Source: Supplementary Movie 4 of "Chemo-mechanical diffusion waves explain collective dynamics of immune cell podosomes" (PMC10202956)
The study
The authors model and film podosomes, actin-rich protrusions grouped in clusters under human monocyte-derived dendritic cells, and test drugs against actin polymerization (cytochalasin D), myosin (blebbistatin) or ROCK (Y27632).

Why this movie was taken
To map F-actin intensity flow across the cluster by image correlation (STICS) with and without drug. Living cells express LifeAct-RFP (F-actin, grey; intensity bar 0-300 AU), imaged by confocal microscopy every 15 s. Two panels run side by side. They carry no treatment label; probably the left is before and the right after a drug, most likely cytochalasin D, but this is not certain. Arrows give local flow direction; their size and colour give magnitude (reference arrow 0.5 µm/min). Each map uses 5 frames (F), successive maps shift by one frame, and the printed clock runs from 0m30s to 24m15s. The thin line encloses the area where vectors are shown; the dotted square matches the size of the analysis window (about 4.5 µm). Scale bars 10 µm.

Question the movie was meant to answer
What are the size, direction and distribution of the F-actin flow vectors in each panel over time, and do the panels differ?

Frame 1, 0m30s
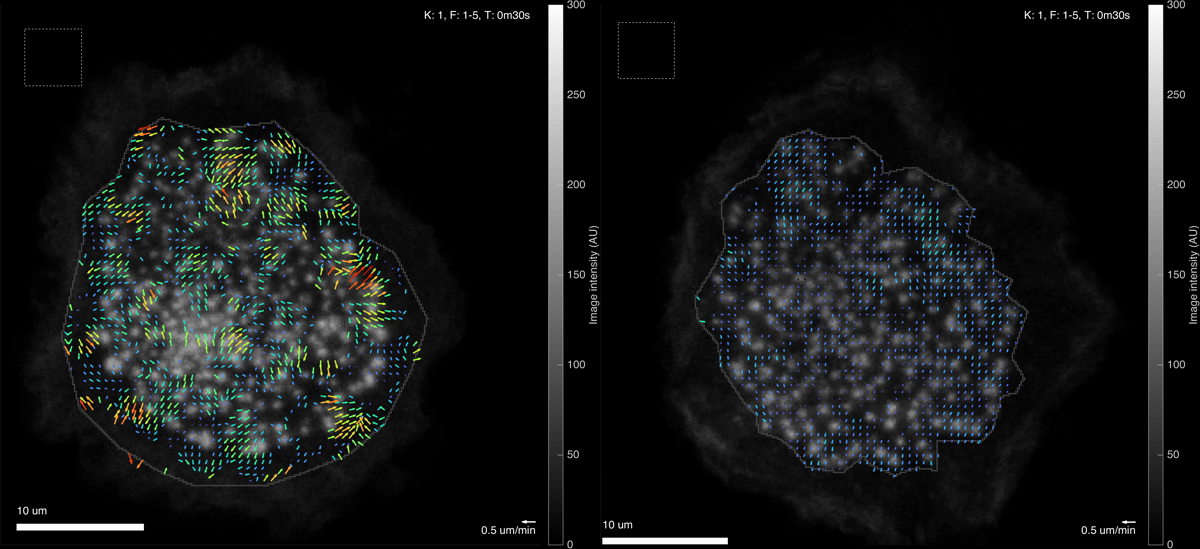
The actin cytoskeleton of the cell in the left recording is in local, uncoordinated motion, while in the right recording it is nearly still. The two whole-cell outlines match closely apart from a shift, so the panels probably show one dendritic cell filmed twice. The cell grips its substrate through a cluster of podosomes. LifeAct-RFP marks their F-actin cores as bright dots within a dimmer network, and a faint, veil-like actin margin surrounds the cluster. In podosomes generally, Arp2/3-driven polymerization pushes the core against the membrane, integrin-adaptor rings anchor it, and myosin-bearing filaments link neighbours. STICS follows how actin intensity shifts over about a minute, testing whether that depends on the process the drug blocks.

In the left recording, patches of aligned vectors several micrometres wide point different ways, and some of the fastest lie near the cluster edge. Typical vectors are about 0.2 µm/min; only a small minority approach 0.5 µm/min. Neighbouring podosomes thus change together without one cluster-wide stream, either by shifting or by brightening and dimming in sequence, although the 4.5 µm window itself smooths neighbouring vectors. Actin is also denser in the lower centre, where cores blur together.

In the right recording, discrete cores persist but vectors are short and fairly uniform; slight whole-cell drift could contribute. In earlier work on these cells, cytochalasin D reduced actin flow while leaving cores intact, but blebbistatin slowed it too (PMC5062568), so the unlabelled panels cannot say which drug acted, if any.

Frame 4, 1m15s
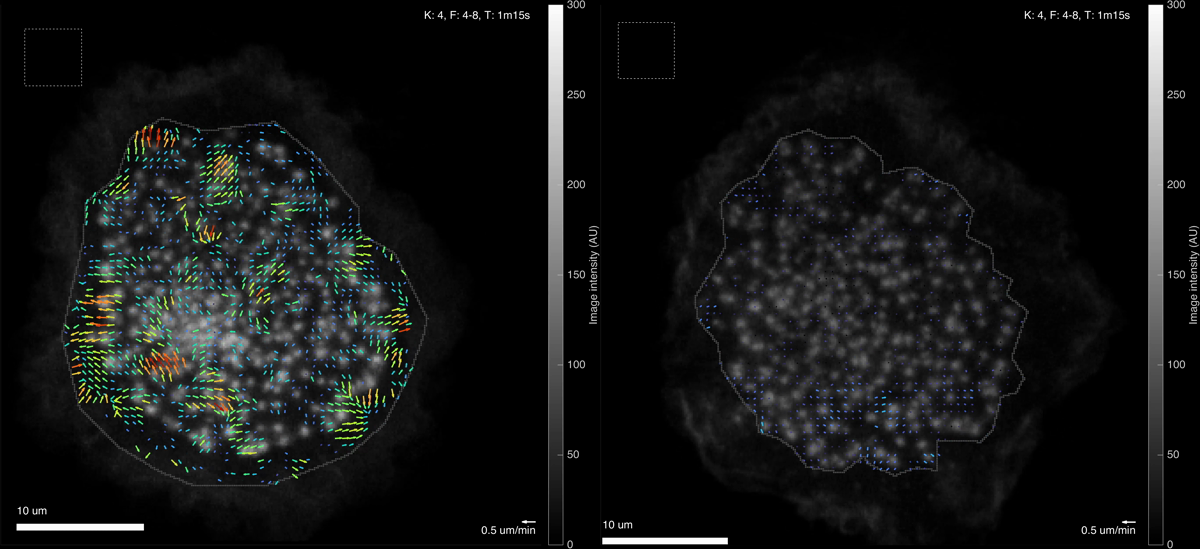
The left cluster keeps redistributing its F-actin, and the regions of fastest movement change within about a minute. The fast patch at the right shoulder weakens, while aligned flow builds along the left flank, roughly perpendicular to the margin, and a new fast patch appears beside the dense central podosomes. The lower-right patch persists throughout. Such turnover suggests short-lived local imbalances between core polymerization and tension in the linking filaments, probably relayed to neighbouring podosomes. Cores brightening and dimming out of step could register as flow without any podosome travelling; in other dendritic cells, core movement explains only part of the actin flow (PMC5062568).

In the right recording, most vectors nearly vanish by the second map and stay minimal, except for weak patches near the edges, while the cores remain distinct and in place. The early uniform field disappears once the first image leaves the averaging window, and the whole pattern shifts by only about 0.1 µm at that step, so the field came from a brief whole-cell or stage shift. These podosomes barely move their F-actin sideways, yet they are losing it: LifeAct signal in the cluster falls by about a tenth within these 45 s, while the left cluster keeps its brightness. Net F-actin loss has therefore probably begun.

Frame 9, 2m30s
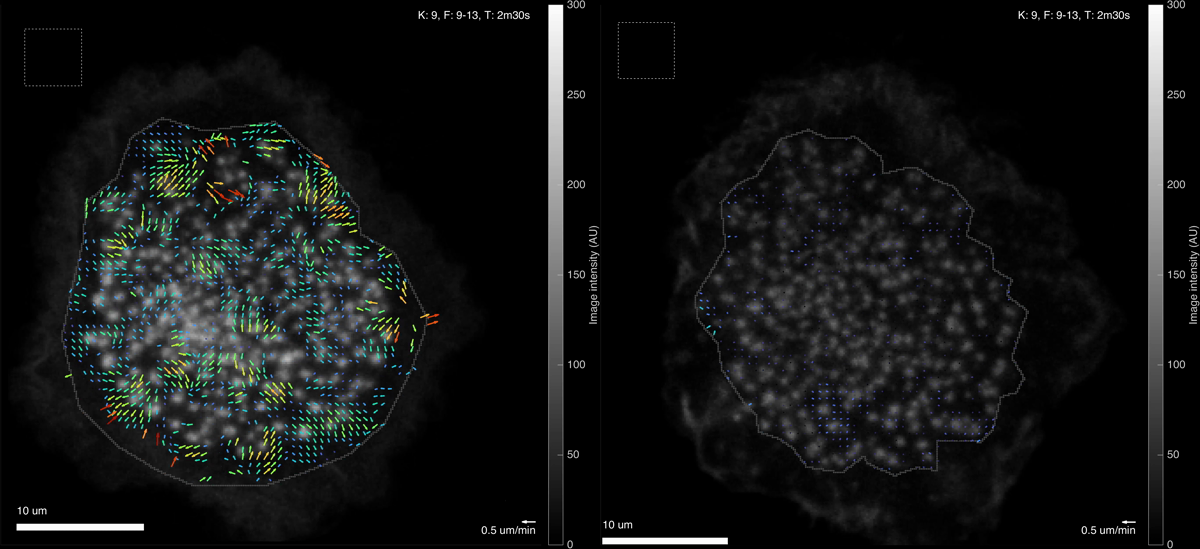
The left cluster almost completely rearranges its actin flow while its podosome architecture holds. The aligned flow along the left flank and the fast patch beside the dense centre both fade within about 30 s. New fast patches arise at the lower margin, then briefly at the upper-left edge, and finally along the upper-right shoulder. The maps at 1m15s and 2m30s share no images, so the turnover is not a product of overlapping averages, although the minute-long window limits how precisely patch lifetimes can be read. The dense central actin persists as flow around it changes, so these movements have not dispersed it; probably local polymerization and filament tension change briefly and largely cancel over time. Isolated fast arrows in the podosome-poor rim are less reliable, because little actin is there to correlate.

The right recording's cores stay distinct and nearly stationary, with only faint flow at the left edge and lower cluster. The F-actin itself is not static: the interior dims by about another tenth while the left cluster does not, and the smooth actin veil around the cluster breaks into ragged, brighter arcs. Lateral movement is thus suppressed among podosomes while the cell margin is being dismantled and rebuilt, which fits a drug acting broadly on actin better than a quiet resting cell.

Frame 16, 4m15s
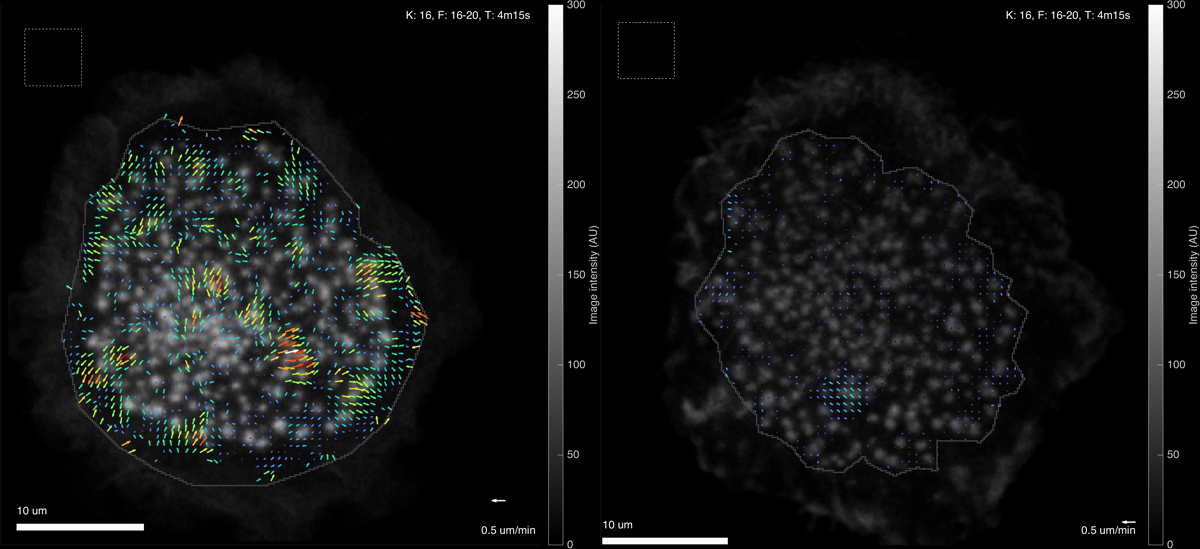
The left cluster's actin keeps reorganizing in short bursts, which now reach the dense central podosomes themselves. After brief fast flow near the top, most of the cluster quietens by about 3m0s. Fast aligned patches then appear within and beside the dense centre, next along the lower-left flank, and finally at the centre's lower-right border, while a patch on the right flank lasts across several overlapping maps. Neighbouring patches align differently, so a single travelling wave or whole-cell drift is unlikely. Groups of podosomes probably undergo separate, brief changes in core growth and filament pull, and the dense centre survives even with fast flow inside it.

The right recording's podosomes remain distinct, as numerous as before and mostly still, but a small, coherent patch strengthens in the lower cluster, where faint flow appeared earlier, and the left edge flickers weakly. Lateral actin movement there is strongly reduced rather than abolished. The patch could reflect residual filament tension or polymerization, or a few cores changing brightness. Meanwhile the interior dims by about another tenth, and bright actin gathers at the left margin outside the cluster, so F-actin is being lost from the cores while some collects elsewhere at the periphery.

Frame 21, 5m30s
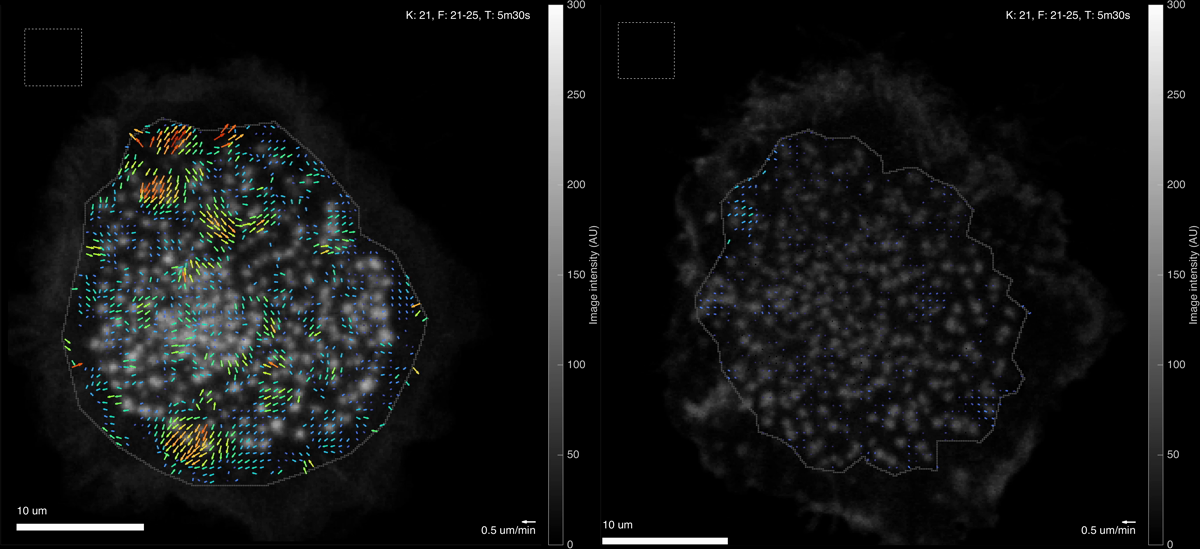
The left cluster shifts its fastest actin movement from beside the dense centre to its periphery, again without losing its podosome pattern. The fast patch at the centre's lower-right border collapses in one 15 s step, so a single image pair probably dominated it; a brief brightness change in a few cores could explain it as well as travel. After a quieter spell, strong flow appears around 5m0s at the upper-left, left and lower margins. The left patch soon fades, but the upper-left and lower patches last through 5m30s, as another patch builds between the top and the centre. The lower patch overlies podosomes, making real actin redistribution plausible, probably from uneven filament tension and core growth. Some top vectors lie over actin-poor rim and are less secure.

The right recording's lower patch fades by 4m45s, and only weak flow flickers elsewhere, ending near the upper-left edge. Its residual actin movement is therefore also transient, but far weaker. Its cores remain distinct and just as numerous as at the start, although the interior has lost about a third of its brightness and the margin has become ragged. Movement has stopped before the podosomes themselves have gone.

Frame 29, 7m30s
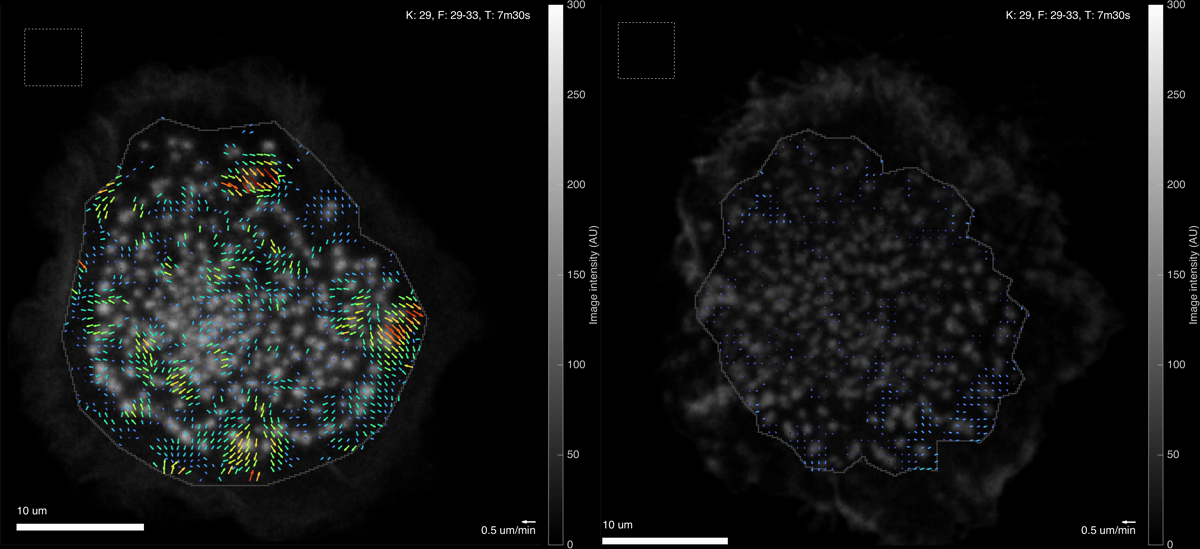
The left cluster keeps shifting its actin locally, and its outline of podosomes begins to change. The upper-left patches fade, then vectors fan around a spot at the dense centre's upper-left border at 6m15s-6m30s and largely disperse by 7m15s. A fan suggests podosomes spreading from, or drawn toward, one point, probably through local filament tension, though cores brightening or dimming there could mimic it. On the right flank, aligned flow appears around 6m30s and strengthens through 7m30s. Those two maps share no image pair, so one brief intensity change cannot explain it. Fast flow along the lower margin moves from lower right toward bottom centre as actin brightens there, while the upper-right shoulder loses about a quarter of its cores. The cluster is thus probably building podosomes at one edge and dissolving them at another. The dense centre persists, with its cores somewhat easier to separate.

The right recording's interior cores hold their pattern but keep dimming. Weak flow recurs mainly at the lower-right border, so residual actin movement is localized and still far slower. The lower cluster has begun to lose cores, and gaps open among those that remain.

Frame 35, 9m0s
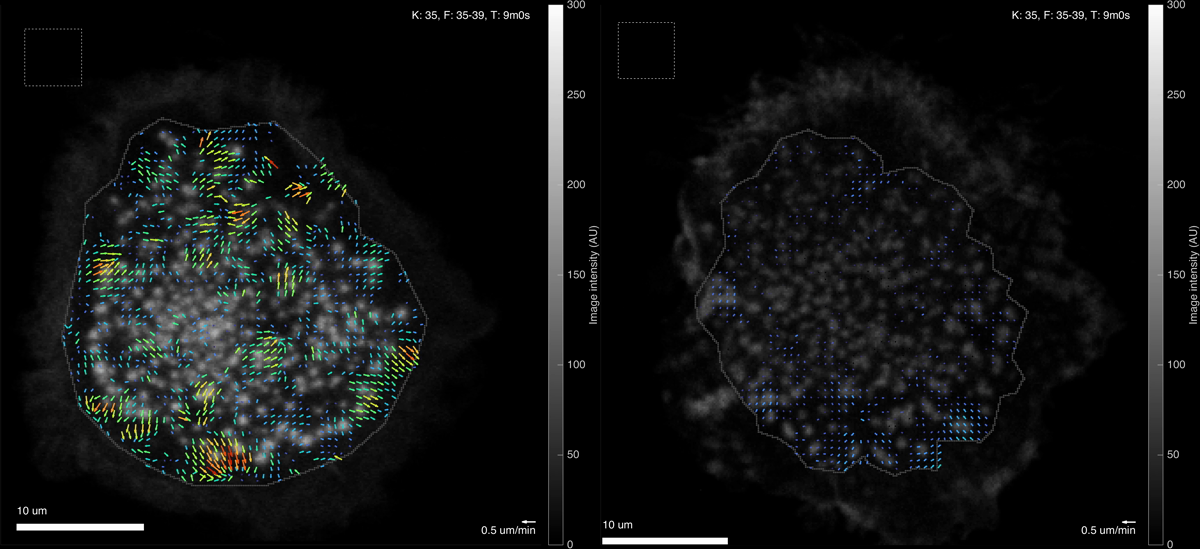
The left cluster's actin moves most persistently among the podosomes above and to the right of the dense centre. A small patch appears there by 7m45s, grows through 8m30s and its alignment steepens by 8m45s, before it breaks up. Those end maps share no image pair, so a single flicker cannot explain it. This patch borders the upper-right shoulder, which keeps losing cores and is now podosome-poor, so the flow may follow actin disappearing from one side as much as a group of cores shifting under unbalanced filament pull. Meanwhile the right-flank patch wanes, flow surges along the top and shoulder around 8m15s-8m30s, and lower-margin flow shifts farther left as podosomes there brighten and multiply. The isolated fast vectors over the emptied shoulder are weak evidence of travelling cores. The dense centre stays comparatively quiet and intact.

The right recording keeps most cores in place, though dimmer, but weak flow spreads from the lower-right border to the lower-left and bottom, then the left edge. Residual actin movement thus favours the cluster periphery, where podosomes are thinning out and merging into larger bodies, and may partly report that local breakdown.

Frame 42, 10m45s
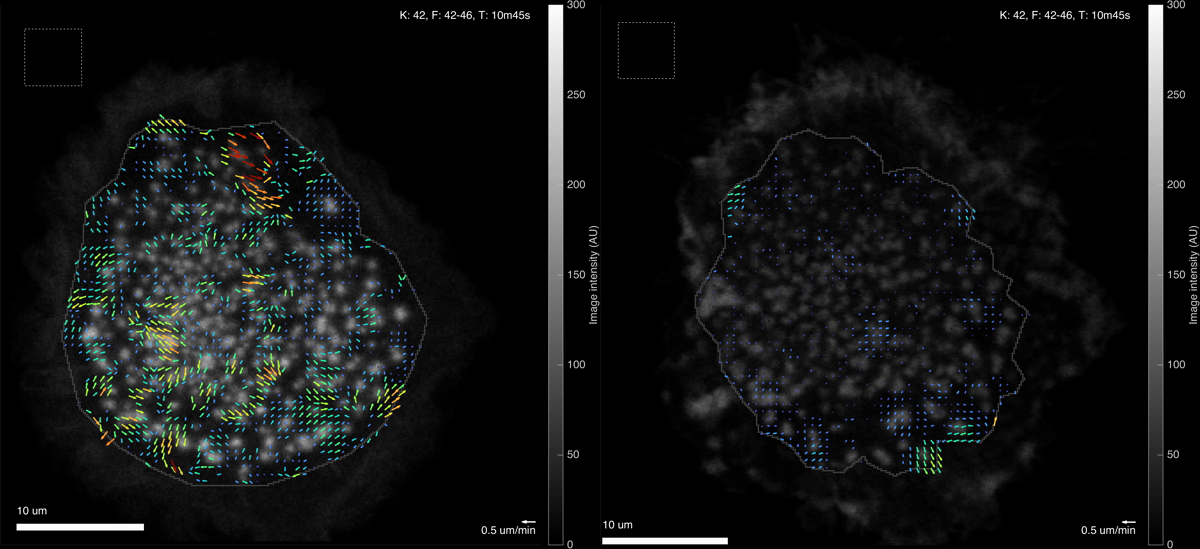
The left cluster's actin surges outward at its left periphery while its dense centre loosens. After a brief burst near the upper-left margin, a lower-left patch builds from 9m15s, peaks around 10m0s, stays fast at 10m15s, then breaks up. The clearest arrowheads in both point toward the margin. The first and last of those lower-left maps share no image pair and podosomes lie beneath them, so sustained outward redistribution of actin is plausible, by core growth toward the edge or by displacement. Flow also rises along the left flank and lower-left edge of the centre around 10m0s-10m15s. By 10m45s central cores look dimmer and more separable, so podosomes may be spreading as local filament tension shifts, though lower core F-actin could look similar. The fast top patch at the end borders the nearly empty upper-right shoulder and is weaker evidence.

In the right recording, bottom-edge flow strengthens and briefly matches left speeds at 10m15s, then declines. It lies where cores have thinned and the survivors are elongated or fused, so it probably marks local collapse of the podosome array, although edge artefacts are possible there. Interior cores stay put and remain numerous, but their contrast is only about two-thirds of what it was at the start.

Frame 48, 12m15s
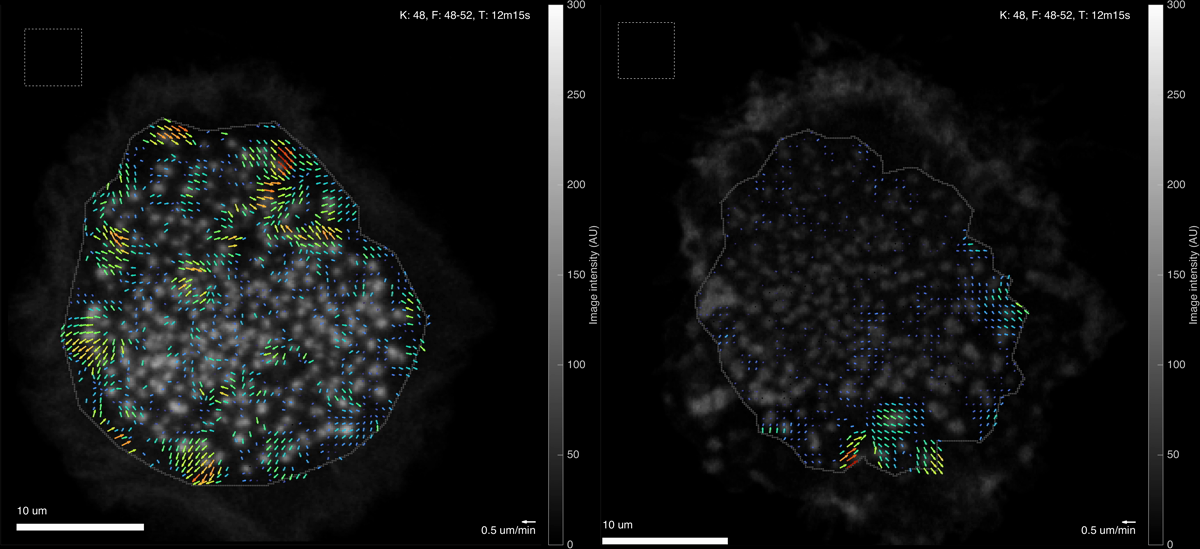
The left cluster rebuilds podosomes in the sparse region toward the upper right, where its F-actin also moves fastest. The flow there lasts the whole interval but reorients, running along one diagonal, then sideways by 11m15s, then along another diagonal. Over the same minutes actin in that shoulder brightens by about half, and nearly all its cores first appear in place rather than travelling in from the edge. The vectors therefore probably follow new core assembly advancing into the gap, with filament tension a possible contributor. A left-flank patch also builds from 11m0s, peaks around 11m30s-11m45s and then wanes. Central fast spots shift rightward before vanishing by 12m15s. The centre remains crowded, so the earlier loosening has not become dispersal.

In the right recording, marginal flow fades by 11m15s, then returns at the bottom, strengthens through 12m0s and reaches left-panel speeds. It extends inward across a zone where cores have largely gone and a few larger actin bodies remain, so it probably reflects those bodies changing shape or brightness, with actin just outside the outline a possible contributor. A weaker patch grows on the right flank. The interior stays nearly still and continues to dim.

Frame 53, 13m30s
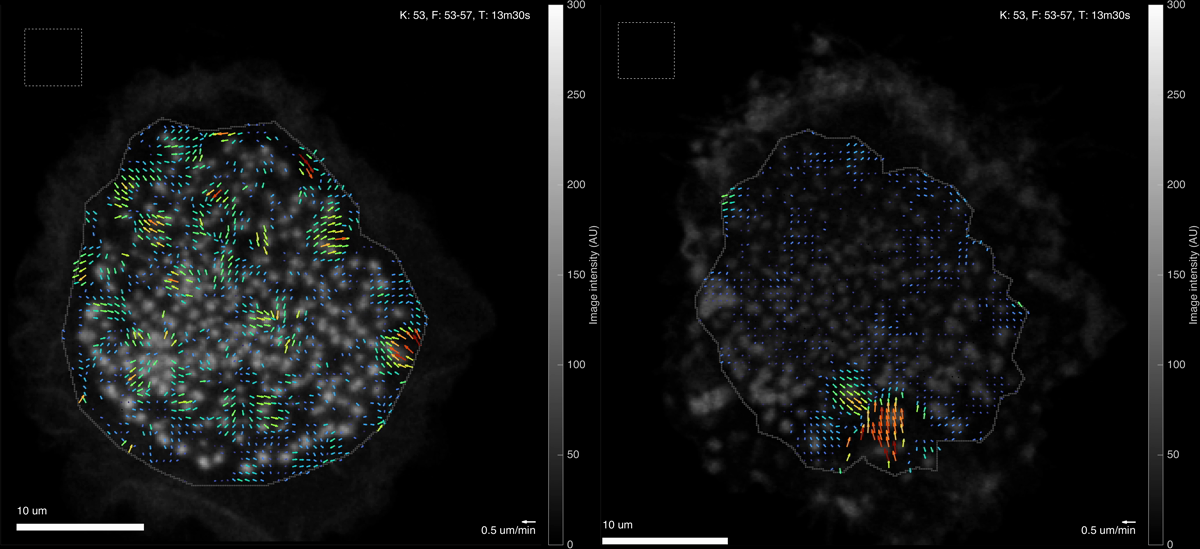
The left cluster's actin briefly moves radially around a podosome-poor gap just right of the dense centre. Vectors fan around the gap at 12m30s-12m45s, then collapse by 13m0s. A core forming or disassembling there would produce this pattern; neighbouring cores drawn toward or released from the gap as filament links rearrange could too. The lower-margin burst peaks at 12m30s and fades, as does another at the upper-left edge. Upper-right flow persists through 13m15s, while new cores fill that shoulder, before shrinking to a shoulder patch; a new burst arises at the right tip. The cluster itself remains intact.

In the right recording, lower-cluster flow nearly disappears by 12m45s, then rebuilds and by 13m30s rivals the left cluster's fastest patches, aligned roughly perpendicular to the margin. It lies in a darkened zone between a bright actin body and the margin, where most small cores have gone. Its start and end maps share no images, so local actin rearrangement there is recurrent, though bright actin crossing the outline could contribute. Very weak vectors now spread through the interior, where cores keep their positions but only about half their opening contrast, so noise may matter more.

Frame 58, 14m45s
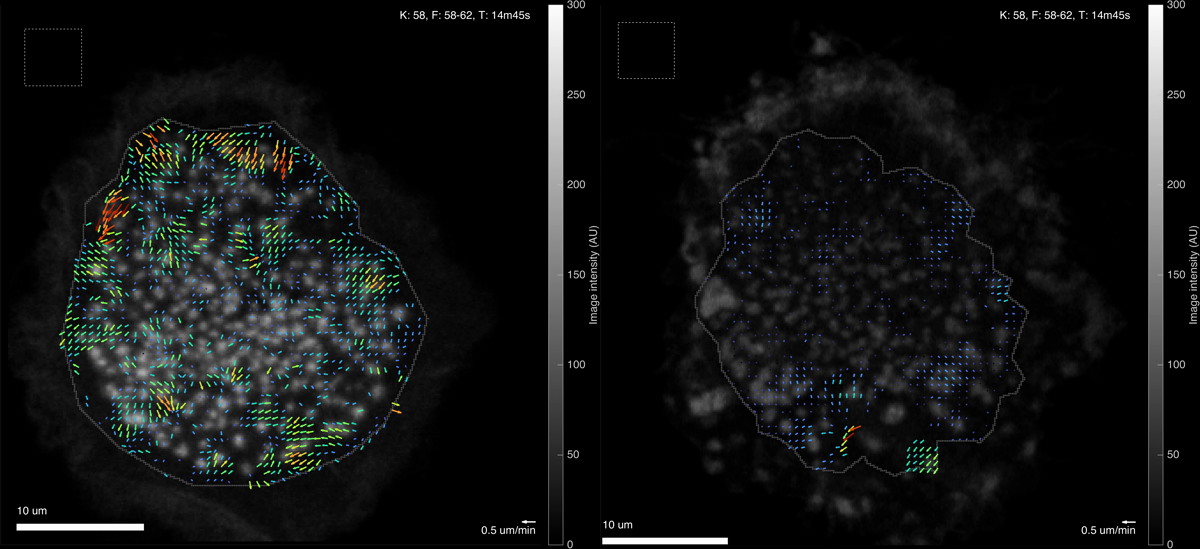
The left cluster loses podosomes from its upper-right shoulder as vectors there turn radial. As the right-tip burst fades, vectors at the shoulder begin to curve around a podosome-poor gap at 13m45s. They fan strongly by 14m0s-14m15s, then disperse by 14m45s. Over the same period actin in the shoulder falls by about a quarter and several cores go, so dissolving cores probably contribute to the fan; relaxing filament links could add to it. A left-flank burst peaks and fades over the same period. Flow then surges along the upper-left edge and top, where scarce cores weaken the evidence, and builds at the lower-right margin, where podosomes are dimming too. The crowded centre stays largely quiet.

In the right recording, the lower burst breaks from aligned into curved flow by 14m0s-14m15s, then shrinks to a few fast vectors. The curve wraps around a diffuse actin patch that has appeared among the few remaining lower bodies. This turning pattern argues against simple drift and suggests one local actin structure forming, reshaping or changing brightness. Interior cores remain in place but keep dimming.

